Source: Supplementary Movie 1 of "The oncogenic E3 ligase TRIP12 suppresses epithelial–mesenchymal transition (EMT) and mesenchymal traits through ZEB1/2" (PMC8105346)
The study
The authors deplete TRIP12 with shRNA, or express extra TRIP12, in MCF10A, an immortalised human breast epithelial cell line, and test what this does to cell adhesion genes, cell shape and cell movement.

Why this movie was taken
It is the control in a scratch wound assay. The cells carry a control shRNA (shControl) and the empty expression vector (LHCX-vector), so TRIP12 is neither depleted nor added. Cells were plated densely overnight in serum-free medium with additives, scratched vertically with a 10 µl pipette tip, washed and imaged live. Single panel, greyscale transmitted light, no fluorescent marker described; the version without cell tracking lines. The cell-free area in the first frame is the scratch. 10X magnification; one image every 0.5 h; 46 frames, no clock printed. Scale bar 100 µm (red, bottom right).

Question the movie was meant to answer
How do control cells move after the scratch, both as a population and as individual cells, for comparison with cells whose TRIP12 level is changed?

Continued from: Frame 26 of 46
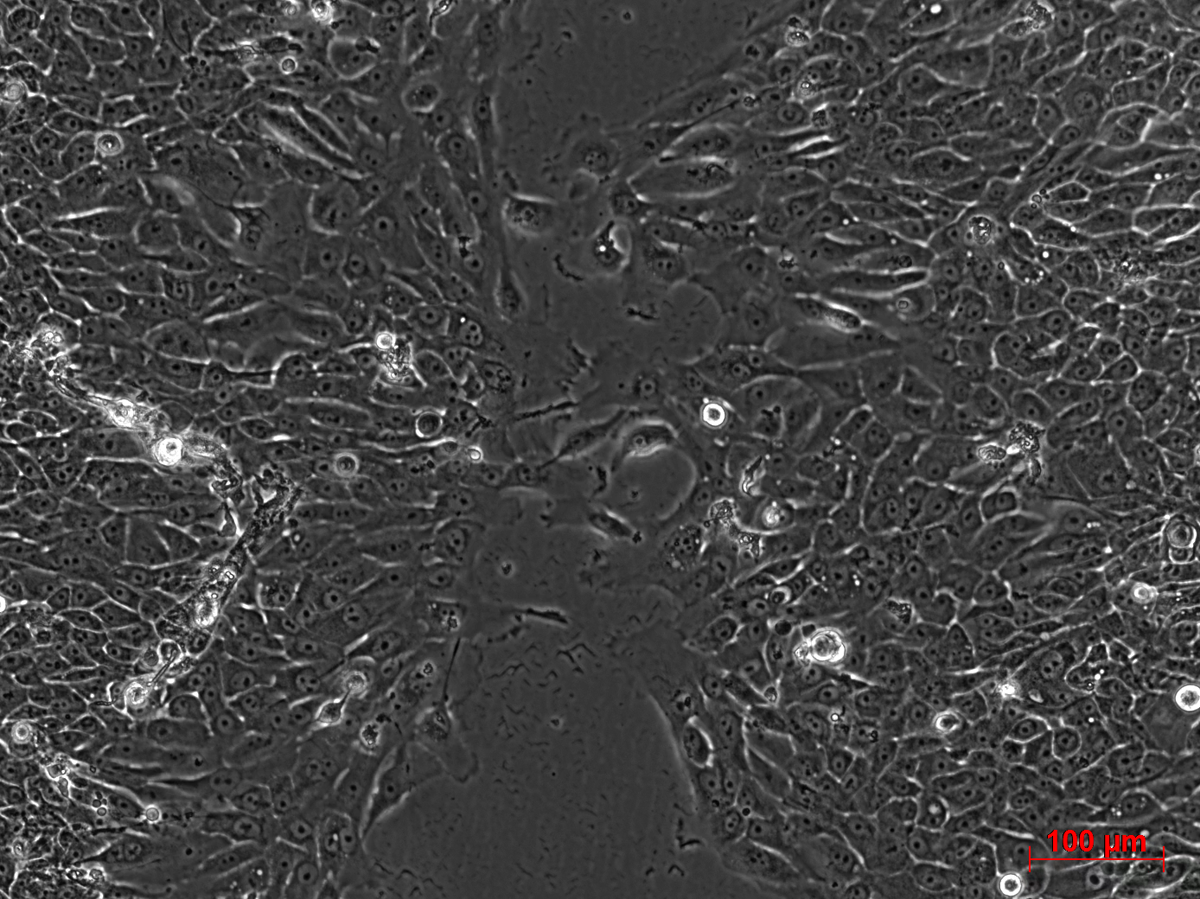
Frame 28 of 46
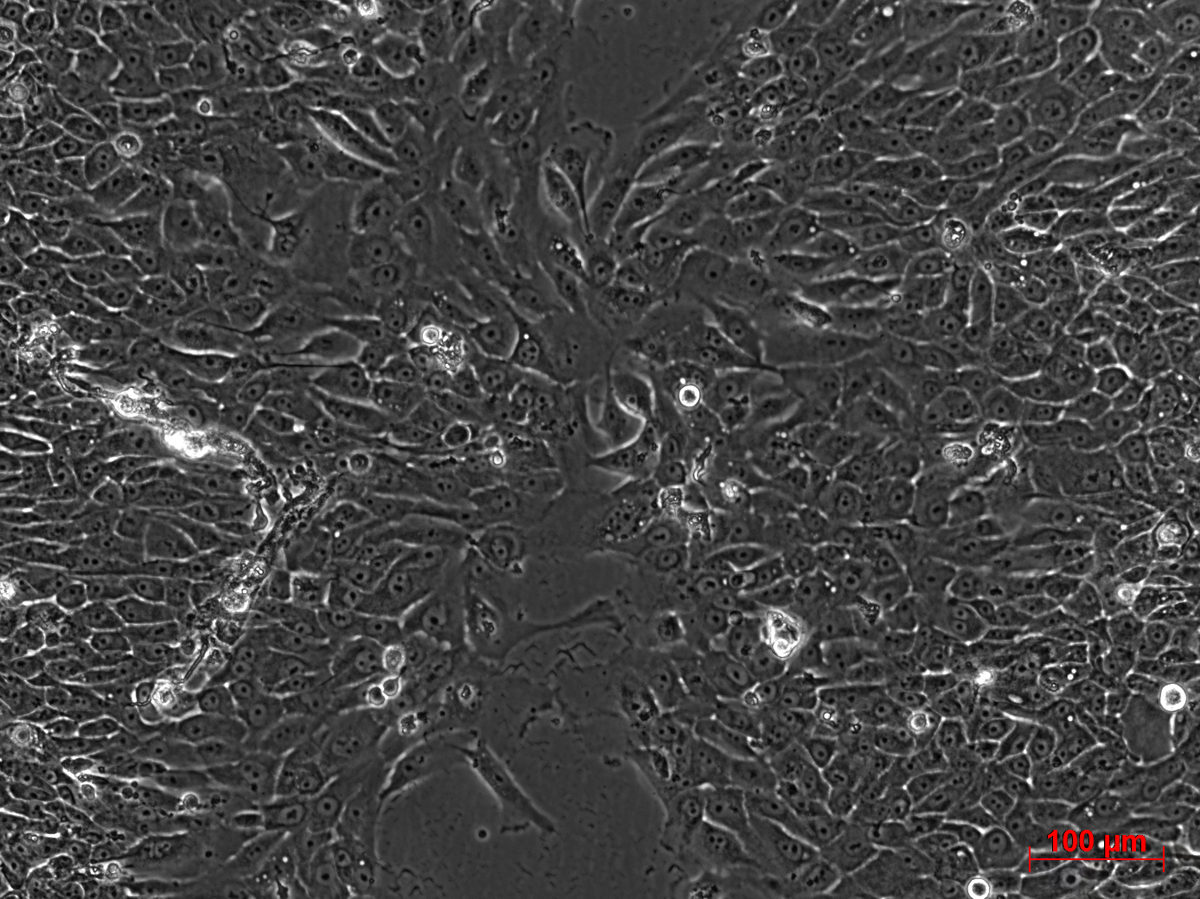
The first contact is zippering into a broad join as the opposing sheets converge around it. The bare patches beside the bridge largely fill within half an hour, and flattened cells from both sides now form a nearly continuous layer there. Cells above the join point radially toward the meeting area, consistent with crawling into the last space, though pull from the new contact could also align them. The wound is left as openings above and below the join. The facing front beside the upper opening gained about 50 µm in 1 h, while the lowest concave edges barely moved.

Behind the facing front, an edge-attached cell lost its tapered shape, rounded up brightly, then became two smaller, equal rounded cells within an hour, another division. Divisions seen so far are scattered and few, so they can add only a little to a closure driven by migration and spreading.

Below, a fan-shaped leader narrowed into a spindle and reached roughly 75 µm into the gap, mostly in the first half-hour, its rear still joined. The smooth arc opposite edged forward again, so its withdrawal was temporary.

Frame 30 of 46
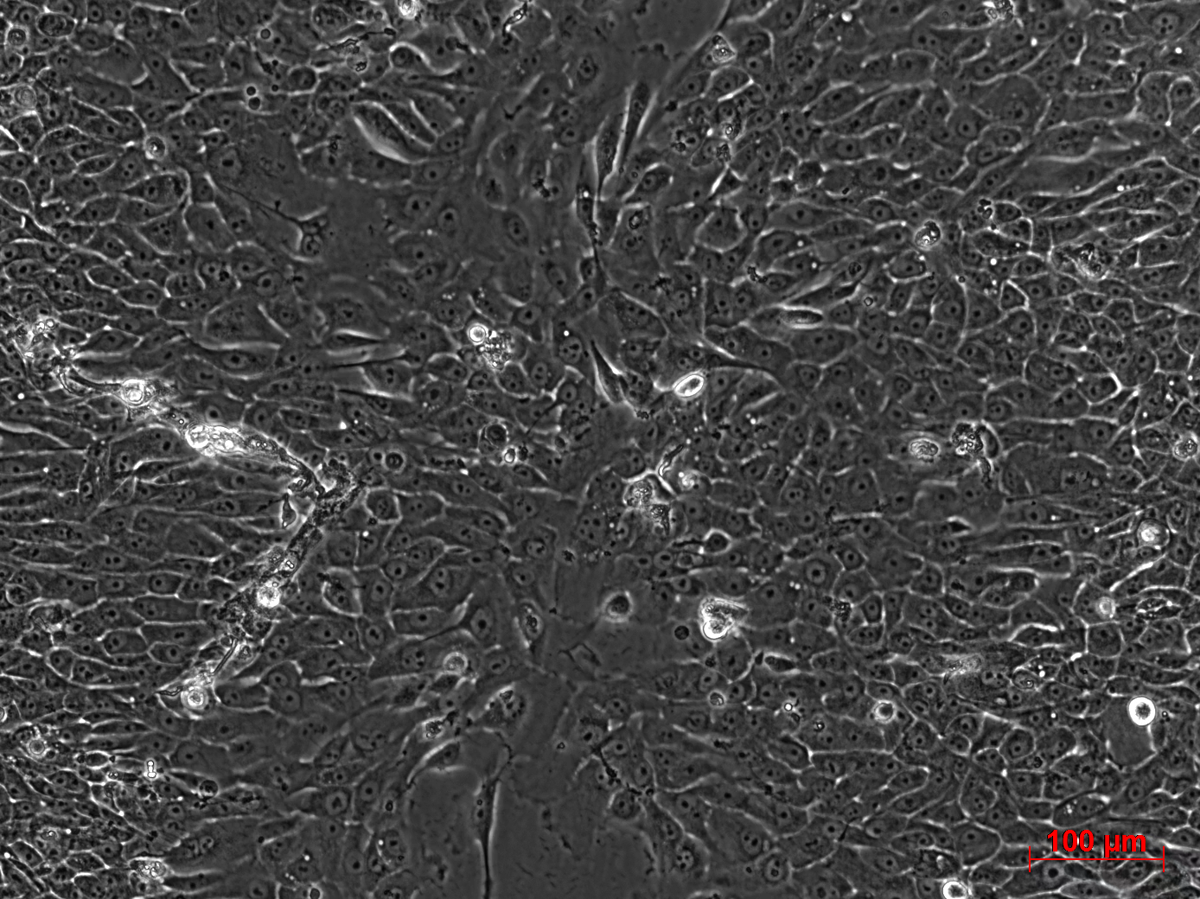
The join keeps lengthening along the wound, and both sheets still converge on it. Rounded cells and debris near the join move inward about 20–45 µm in 1 h, and the sheets deeper in about 12–20 µm. Early contact has therefore not stopped the advance. At the join, one spread cell narrows into a spindle, probably because converging neighbours take up its room. The upper opening shrinks from about 140 to 65 µm across.

In the lower opening, a wedge-side cell carries its body about 40 µm inward as the thin process beside it shortens, consistent with contraction following extension. Flat cell margins now appear to cover most of the upper part of this opening. The facing leader turns along the remaining gap and thins until its tip leaves the view; again, a pioneer's direction is unstable.

The paired daughters spread back into adjoining flat cells within half an hour, completing that division. A bright round cell by the join becomes oval, but it has been a sphere for at least 6 h, far longer than the roughly one-hour roundings of the dividing cells, so the change is unlikely to be anaphase.

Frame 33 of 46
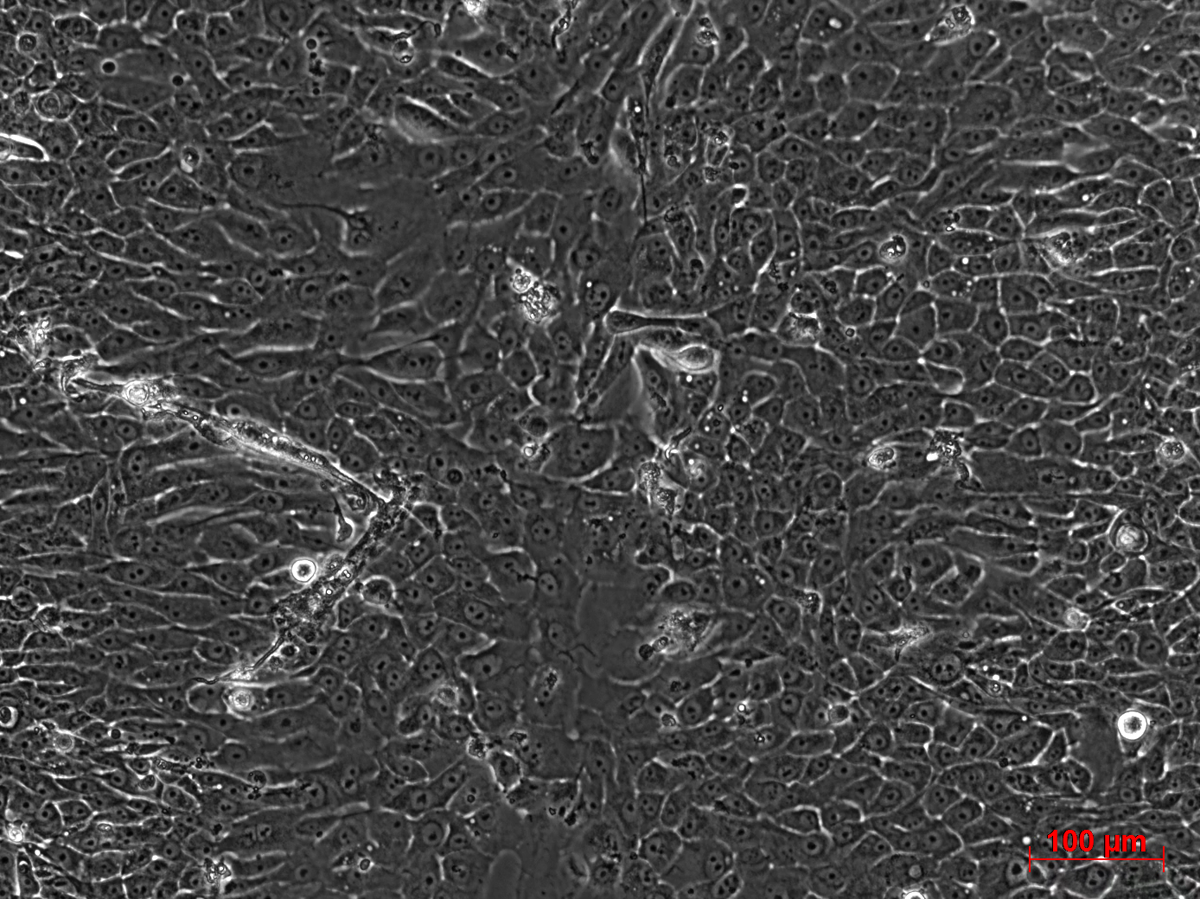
The epithelium is close to sealing the visible scratch, yet both sheets still feed cells into the join. The lower opening shrinks from well over 100 µm to a small remnant as cells enter from both sides, and elongated cells now occupy most of the upper opening. On the side facing the wedge, a debris strand lying on the sheet records the movement: its end nearest the join travels about 45 µm in 1.5 h while its rear end barely shifts, so the strand lengthens. The sheet there is therefore probably stretching as well as translating, as expected if front cells pull followers. On the wedge's side, rounded cells move about 25–35 µm, and deeper ones 10–20 µm.

Cells that reach the upper join turn and move along it, toward the last opening, at about 25 µm/h; a clump there travels almost 40 µm this way. With cells ahead in place of open surface, motion is being redirected along the seam.

The thinned leader loses its long process within half an hour. The persistent oval cell compacts and re-spreads without daughters, so it was alive but not dividing. In the wedge-side sheet, two bright-edged rounded cells appear together and flatten within half an hour, probably a division. A new bright sphere beside the strand could be a loosened or mitotic cell.

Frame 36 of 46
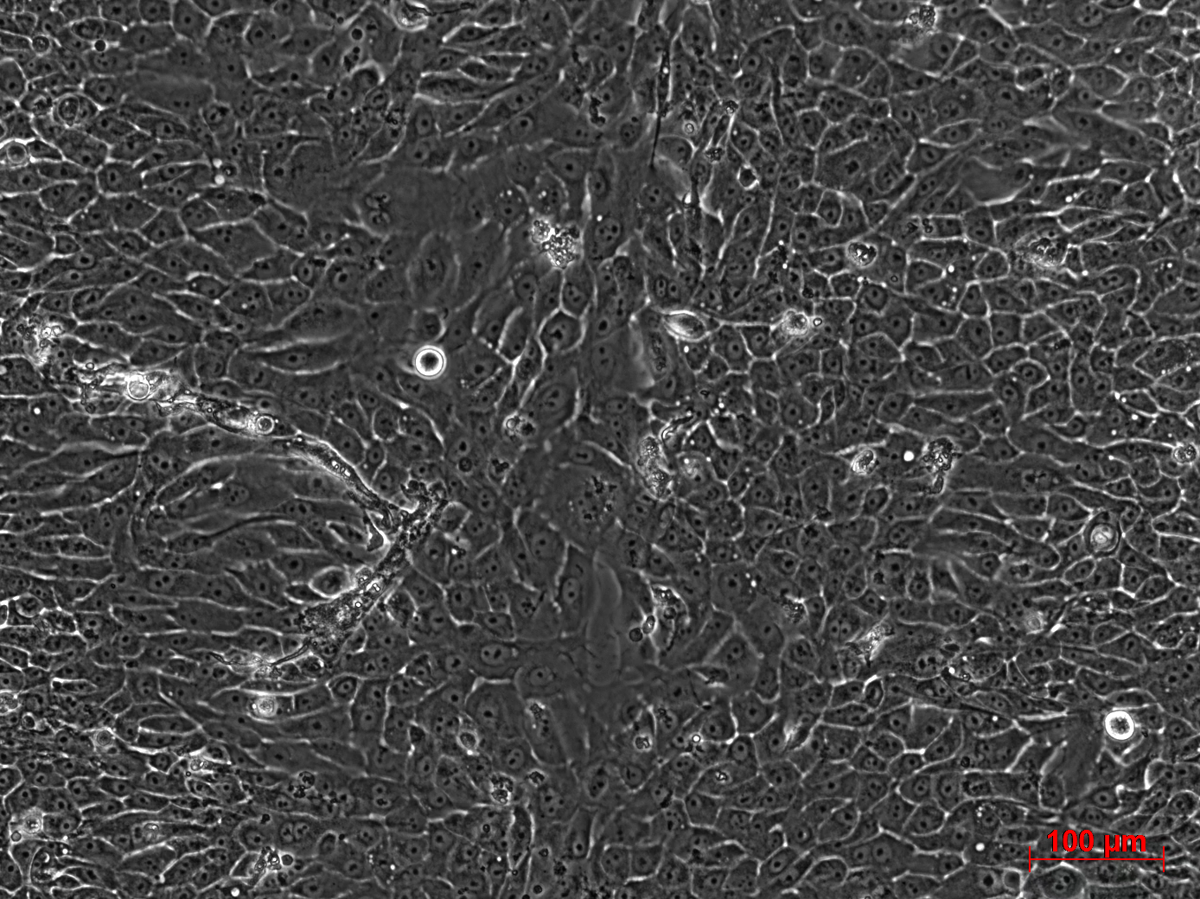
The epithelium is shifting from closing the wound to settling as a continuous layer, and its sheets are slowing. The strand end nearest the join travels only about 20 µm in 1.5 h, against about 45 µm before, and rounded cells opposite about 10–25 µm. Loss of free edge and renewed contact probably restrain crawling. Flow along the join now outlasts the inward drive: a clump near it moves mainly along the former wound, about 45 µm, mostly in the first hour, and cells around it slide the same way. Cells cover the lowest opening, a very broad, thin cell spreads at the join, and the remaining smooth patches narrow. Behind the front facing the wedge, many elongated cells become more polygonal, suggesting that stretch is relaxing.

One spindle cell within that strand-bearing sheet thickens, then becomes a bright sphere within about an hour. This is strong evidence for mitotic entry, though detachment remains possible. The earlier sphere beside the strand flattens into a single oval cell after 1–1.5 h, so it was probably a living cell rather than debris; two daughters are not clear.

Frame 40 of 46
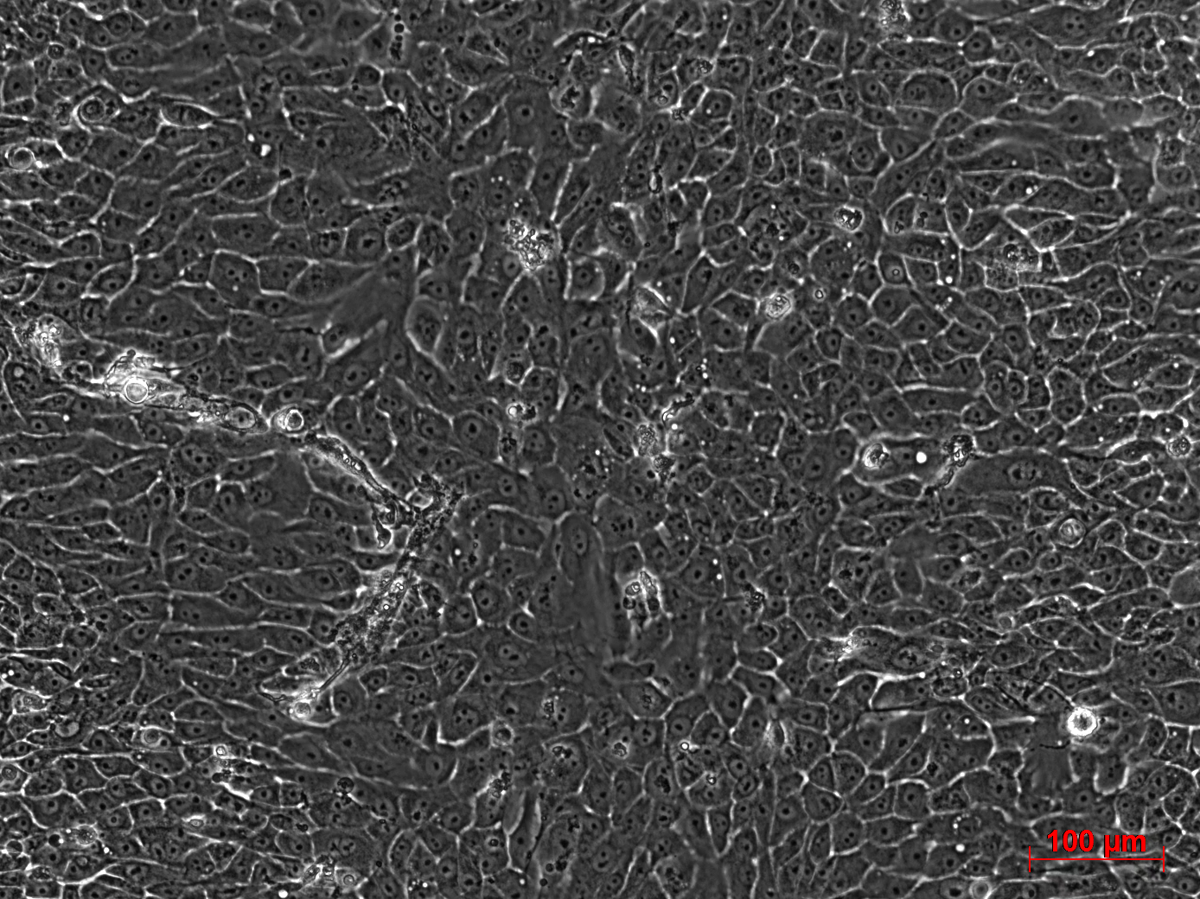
The epithelium is now settling into a continuous layer, and its shared inward drive is fading. The debris strand's end nearest the join shifts only about 10–15 µm in 2 h. On the wedge's side, some rounded cells or debris still drift inward about 20–30 µm, but others move mainly along the former wound or slightly away from it. With little free edge left, neighbours probably restrain one another, leaving local rearrangements instead of a common pull. Cells across the join become more polygonal and clearly outlined, and the last elongated smooth patch narrows under thin cell margins, consistent with relaxing stretch, though junction maturation itself cannot be seen.

The sphere in the strand-bearing sheet splits into two adjoining cells within half an hour, which flatten over the next. After its earlier rounding, this is convincing evidence of division. Nearby, a thin, fan-shaped cell margin later spreads back from the join, perhaps showing lost wound-directed polarity. A sphere deep in the wedge-side sheet stays rounded throughout, so it may be detached or dying instead.

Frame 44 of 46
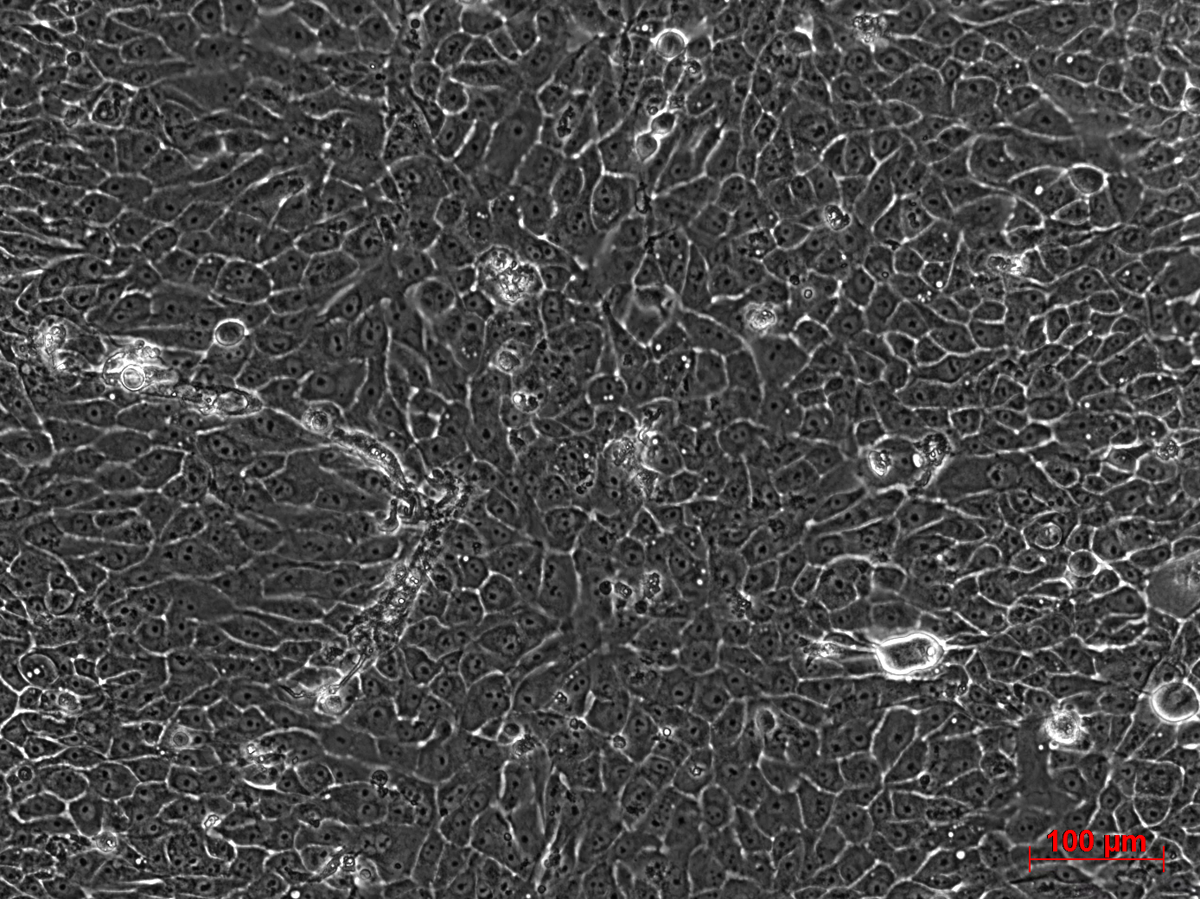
The epithelium now behaves as one layer, with the common inward drive nearly gone and cell division, local rearrangement and shape changes taking over. The strand end nearest the join shifts only about 10 µm in 2 h. Rounded cells on the wedge's side move about 10–15 µm, while a clump at the join drifts about 25–30 µm, partly along the former wound. Neighbours fill the last elongated smooth patch within the first hour, completing visible closure.

Divisions are now frequent. Near the strand, a sphere becomes two dark, adjoining cells within half an hour. On the wedge's side and by the join, at least three more cells round up inside the packed layer and are replaced by pairs half an hour later.

In the wedge-side sheet, a long flat cell contracts within half an hour into a thick, bright-edged body, then holds that shape, with taut strands still anchoring one end. Its length of rounding suits mitosis, though contraction is possible; no daughters appear yet. A very large cell deeper in also rounds. The persistent deep sphere becomes dimmer and granular without flattening, which favours death over mitosis.

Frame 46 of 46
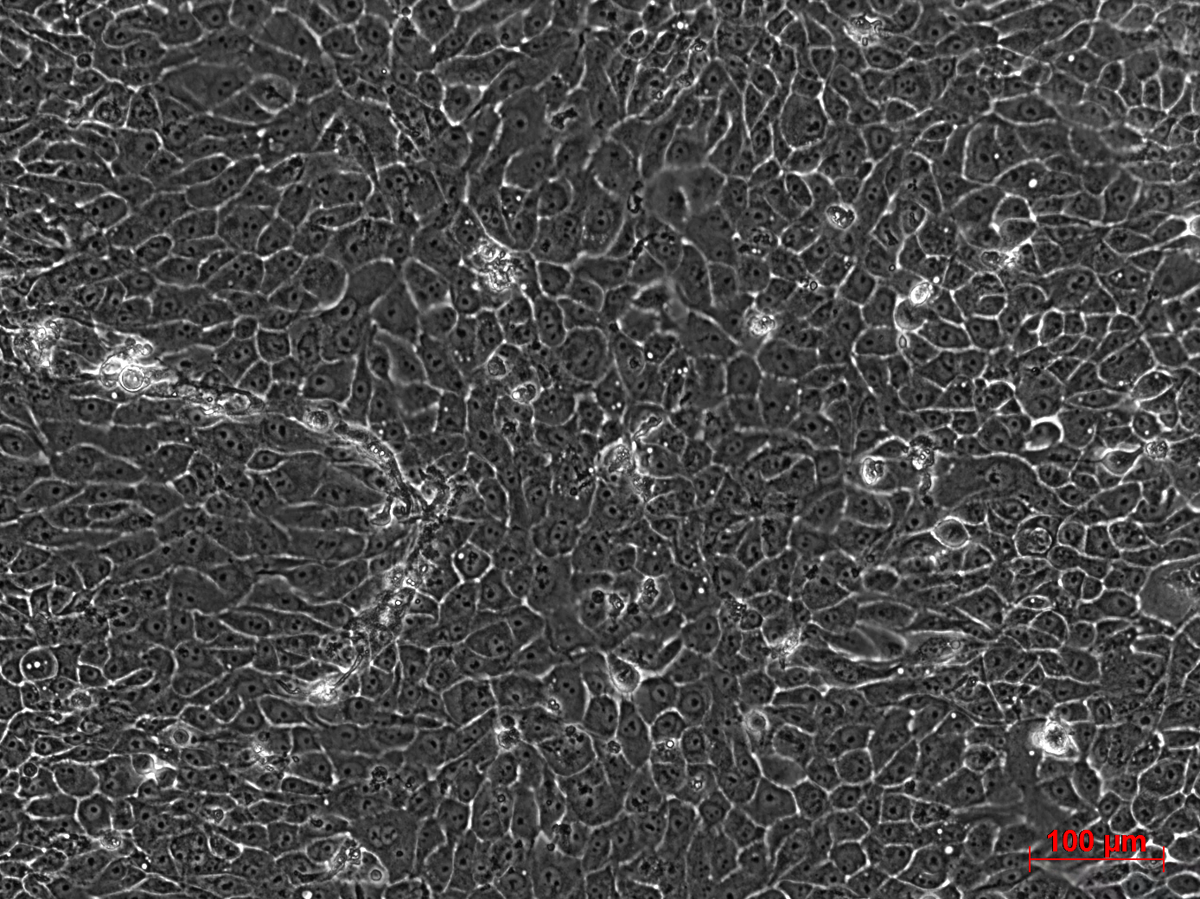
The epithelium ends the movie as a closed, tightly packed layer with almost no wound-directed drift, about 4 µm/h, while its cells keep dividing. In 1 h the debris strand and most rounded cells shift only about 5–15 µm, and some clumps move slightly away from the join. With no free edge, contact probably restrains net advance, but it has not stopped the cell cycle.

The contracted body in the wedge-side sheet re-flattens within half an hour into two adjoining cells separated by a sharp boundary. This argues against detachment or death and makes division the best reading. Nearby, a rounded cell is replaced by two small, dark cells, and two neighbouring cells round up together, each with a bar across its middle that looks like a metaphase plate. They flatten within half an hour, so spheres that vanish this quickly have mostly divided and re-spread rather than floated off.

As a baseline, control cells close most of a 700–750 µm wound in about 16 h and its last patch by about 20.5 h, mainly as coupled sheets with transient, mostly tethered leaders. Divisions before the fronts met were too few to fill the gap; most of the late ones followed closure.

